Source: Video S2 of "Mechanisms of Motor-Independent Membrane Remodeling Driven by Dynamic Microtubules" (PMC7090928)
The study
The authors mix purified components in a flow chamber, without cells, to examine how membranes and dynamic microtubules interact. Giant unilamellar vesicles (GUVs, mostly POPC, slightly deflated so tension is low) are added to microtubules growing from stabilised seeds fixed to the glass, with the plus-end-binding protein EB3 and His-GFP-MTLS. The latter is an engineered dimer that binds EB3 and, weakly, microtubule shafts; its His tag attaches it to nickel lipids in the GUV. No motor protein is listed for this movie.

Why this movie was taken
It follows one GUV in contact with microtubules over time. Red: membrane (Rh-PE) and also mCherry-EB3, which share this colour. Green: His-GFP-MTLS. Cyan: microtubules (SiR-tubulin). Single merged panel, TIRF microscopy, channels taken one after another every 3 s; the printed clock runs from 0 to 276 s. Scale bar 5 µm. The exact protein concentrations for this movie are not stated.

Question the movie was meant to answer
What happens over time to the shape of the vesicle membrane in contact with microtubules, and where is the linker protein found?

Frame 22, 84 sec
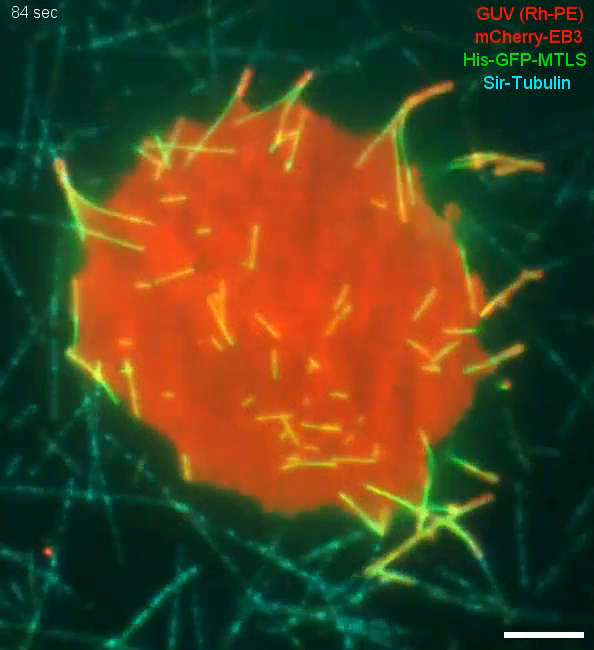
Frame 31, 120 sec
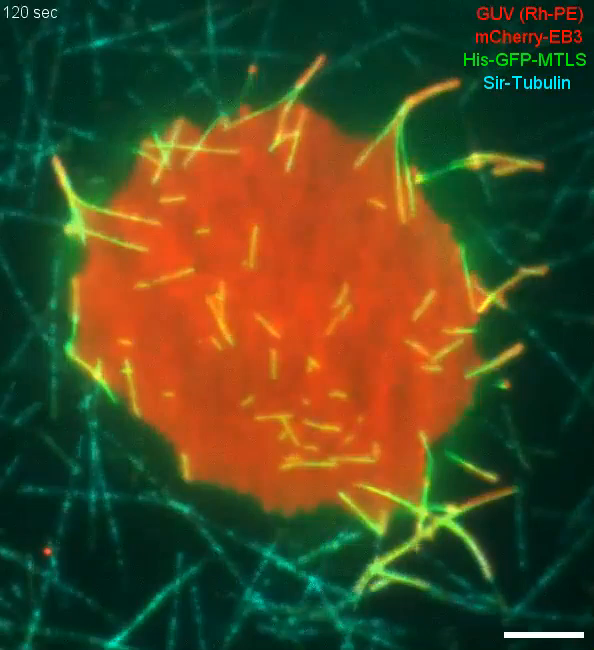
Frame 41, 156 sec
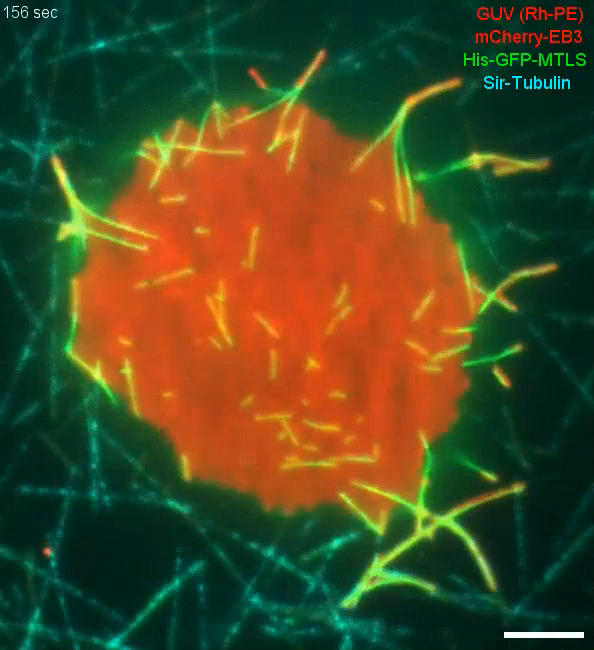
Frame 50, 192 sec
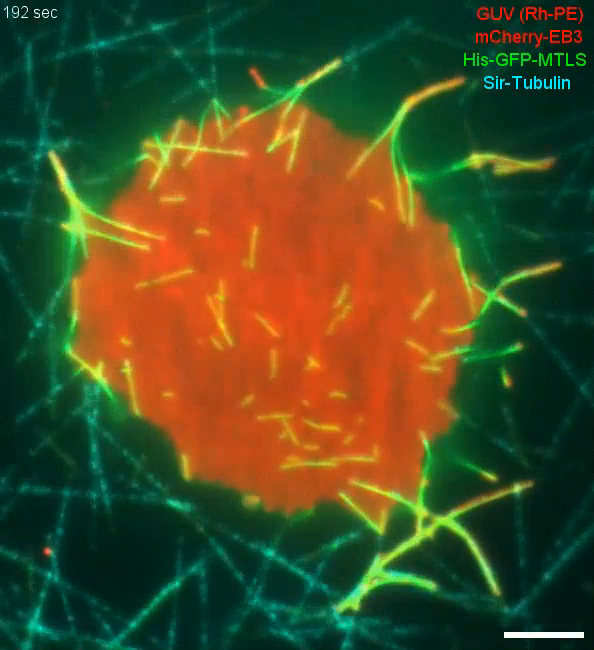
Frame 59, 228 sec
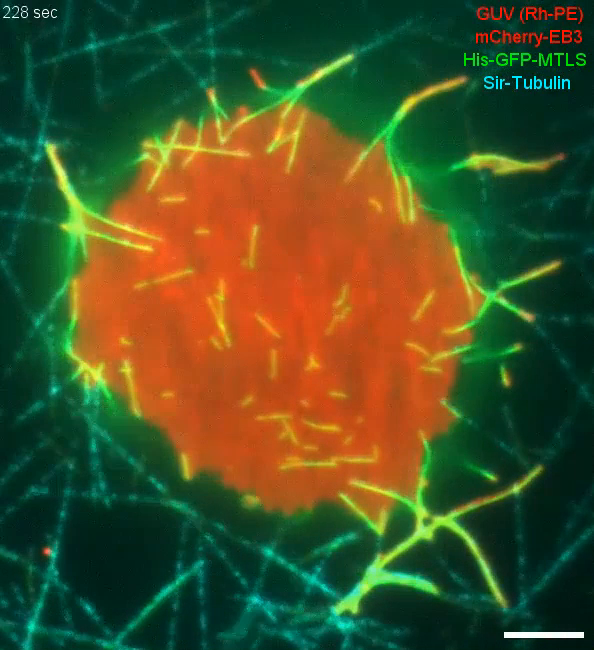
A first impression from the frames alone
Possible transfer of membrane from a spike to a neighbouring deposit, followed by separation. Seen: at 120 s the spike carries membrane/EB3 signal and a small dot lies below it. By 132 s the dot is a rod touching the spike. By 144–156 s the rod has separated and keeps strong membrane/EB3 signal, while the spike keeps linker but has lost most of that signal. The gain in one structure coincides with the loss in the other. Inference: membrane may have moved onto a second filament and then been cut off, a motor-free scission by competing tracks. The notes treated the stalk's loss and the rod as separate events. Alternatively, EB3 left the spike while the rod merely settled into the TIRF layer.

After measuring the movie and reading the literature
Apparent membrane hand-off between neighbouring spikes not established
In one event in one vesicle, a membrane-coloured rod appears beside a spike, touches it and comes apart, but most of the spike's later loss does not turn up in the rod, so neither transfer of membrane nor a cut is shown.

The spike on the lower right flank is a membrane tube lying along microtubules. At 120 s a small spot sits just below it. At 132 s the spot has become a rod touching the spike at a kink; at 144 s a gap separates them and the spike is mostly green. This is one event in one vesicle, resting on three images 12 s apart. None of the four other movies opened shows a like event in the frames sampled.

What cannot be tested comes first. Lipid and EB3 share red, depth is hidden by TIRF, and there is no bleaching experiment. Nothing here can therefore prove that lipid moved or that a tube was cut.

The conservation test gives a split result. From 120 to 132 s the rod gains 18,547 red units while the distal spike loses 8,491. With the stalk included, the total changes by only -4 to +11%, depending on how much stalk is counted. A small transfer in that step is thus allowed, and this counts against my reading. From 132 to 144 s the spike loses 31,751 and the rod gains nothing; the total falls 30-32% in all four regions. Most of the spike's loss did not go into the rod. Saturation, vesicle bleaching and display rescaling do not explain it.

My preferred reading is inferred, at about 55%. The spot lay within or beside the vesicle footprint at 24-36 s and was left outside as the edge retreated, so it did not need the spike for its membrane or EB3. Its lower end stayed put from 48 to 276 s. A tilted, coated microtubule laid down into the illuminated layer would look like this. The later gap forms because the spike swings up. Whether the rod was severed is unknown.

The spike's loss has partial parallels. Of 13 other boxes, five lost at least 44% of their red while green rose, representing about three sites; six kept their red and two were too dim. Most losses were gradual; only one approached the spike's abrupt drop. Narrowing, retraction and EB3 departure all remain possible. A 36% fall in the spike's tubulin colour hints at a microtubule change; lipid-only tubes in Video S5 show that lipid should contribute too.

The source passages and figures seen report tension, thin long tubes and tip detachment, not transfer or scission. Published friction-driven scission used scaffold or curvature proteins and pulling; bare tubes resisted. I found no motor-free equivalent, but this event does not establish one.

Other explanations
A. Some membrane moved from stalk/spike to rod in step 1, then they parted (about 12%). For: contact; step-1 sum changes -4 to +11% with stalk included. Against: step 2, holding most of the spike's loss, adds nothing to the rod; sum falls 30-32%; the dot already had red; red-losing stalks exist elsewhere. TIRF sums are not lipid amounts.
B. Contact then unzipping without transfer (about 40%, compatible with the best explanation). For: kink at f34, spike swings up at f38 while the rod stays. Against: one image of contact.
C. Most spike loss is mCherry-EB3, not lipid (about 35%, compatible). For: shared colour; SiR-tubulin colour falls 36% at step 2 (14,878 to 9,540), hinting at a microtubule change. Against: the pre-loss red is broad and vesicle-bright; in S5, without EB3, Rh-PE alone lights tubes (red 151-173).
D. Rod truly severed from the vesicle (about 15%). For: visible gap, and rod red falls after 156 s (41,040 to 24,913) without returning to its earlier level. Against: an out-of-plane tether is invisible; the gap is made by the spike moving.
E. Display, bleaching or saturation (under 5%): controls stable.
Percentages overlap because several can hold together.

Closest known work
Nearest, opened: PMC7090928 (source), same assay. It reports tension rise, thinner long tubes and tube retraction or tip detachment, which could account for the stalk's loss. Left over: a rod touching and separating from a spike, seen once, cause unknown.
PMC5576516 (opened at passages): friction-driven scission of BAR-scaffolded tubes, including kinesin-pulled and a branched tube; bare tubes did not break at about 20 µm/s. Differs: scaffold, and scission directly imaged.
PMC6876568 (opened at passages): reticulon makes elongating nanotubes break; lipid-only control tubes did not. Differs: curvature protein and imposed pulling, no microtubule adhesion.
PMC4557341 (opened at passages): KIF1A pulls helical tubes along microtubules; no fission in the passages returned. Differs: motor.
PMC4021352, PMC4071412 (abstracts only): motors provide tension supporting fission in cells.
Six searches found no motor-free scission by competing microtubules; only the openly licensed part of PMC was searchable.

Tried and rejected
Conservation over the whole event: rejected, sum falls 30-32% at step 2 in 4 of 4 regions. My earlier statement that step 1 also breaks conservation: withdrawn; it held only because the stalk was left out. My earlier statement that red-losing stalks are common: narrowed to 5 of 13 boxes, about 3 sites, mostly gradual. Label 'artefact': withdrawn, because no artefact was demonstrated; 'not real' here means that the claimed transfer and cut are not established, not that the images are false. Global rescale, bleaching, saturation: rejected. 'dep topR' (1.48) and 'red dot' (15.9) in a check discarded: box background dominates. Hidden tether: none resolved after f44, but TIRF cannot exclude it. S3-S6: no comparable event in sampled frames. S3 side stalk: red about 177 to 84-120, green about 159 to 198-219, possibly the same vesicle.

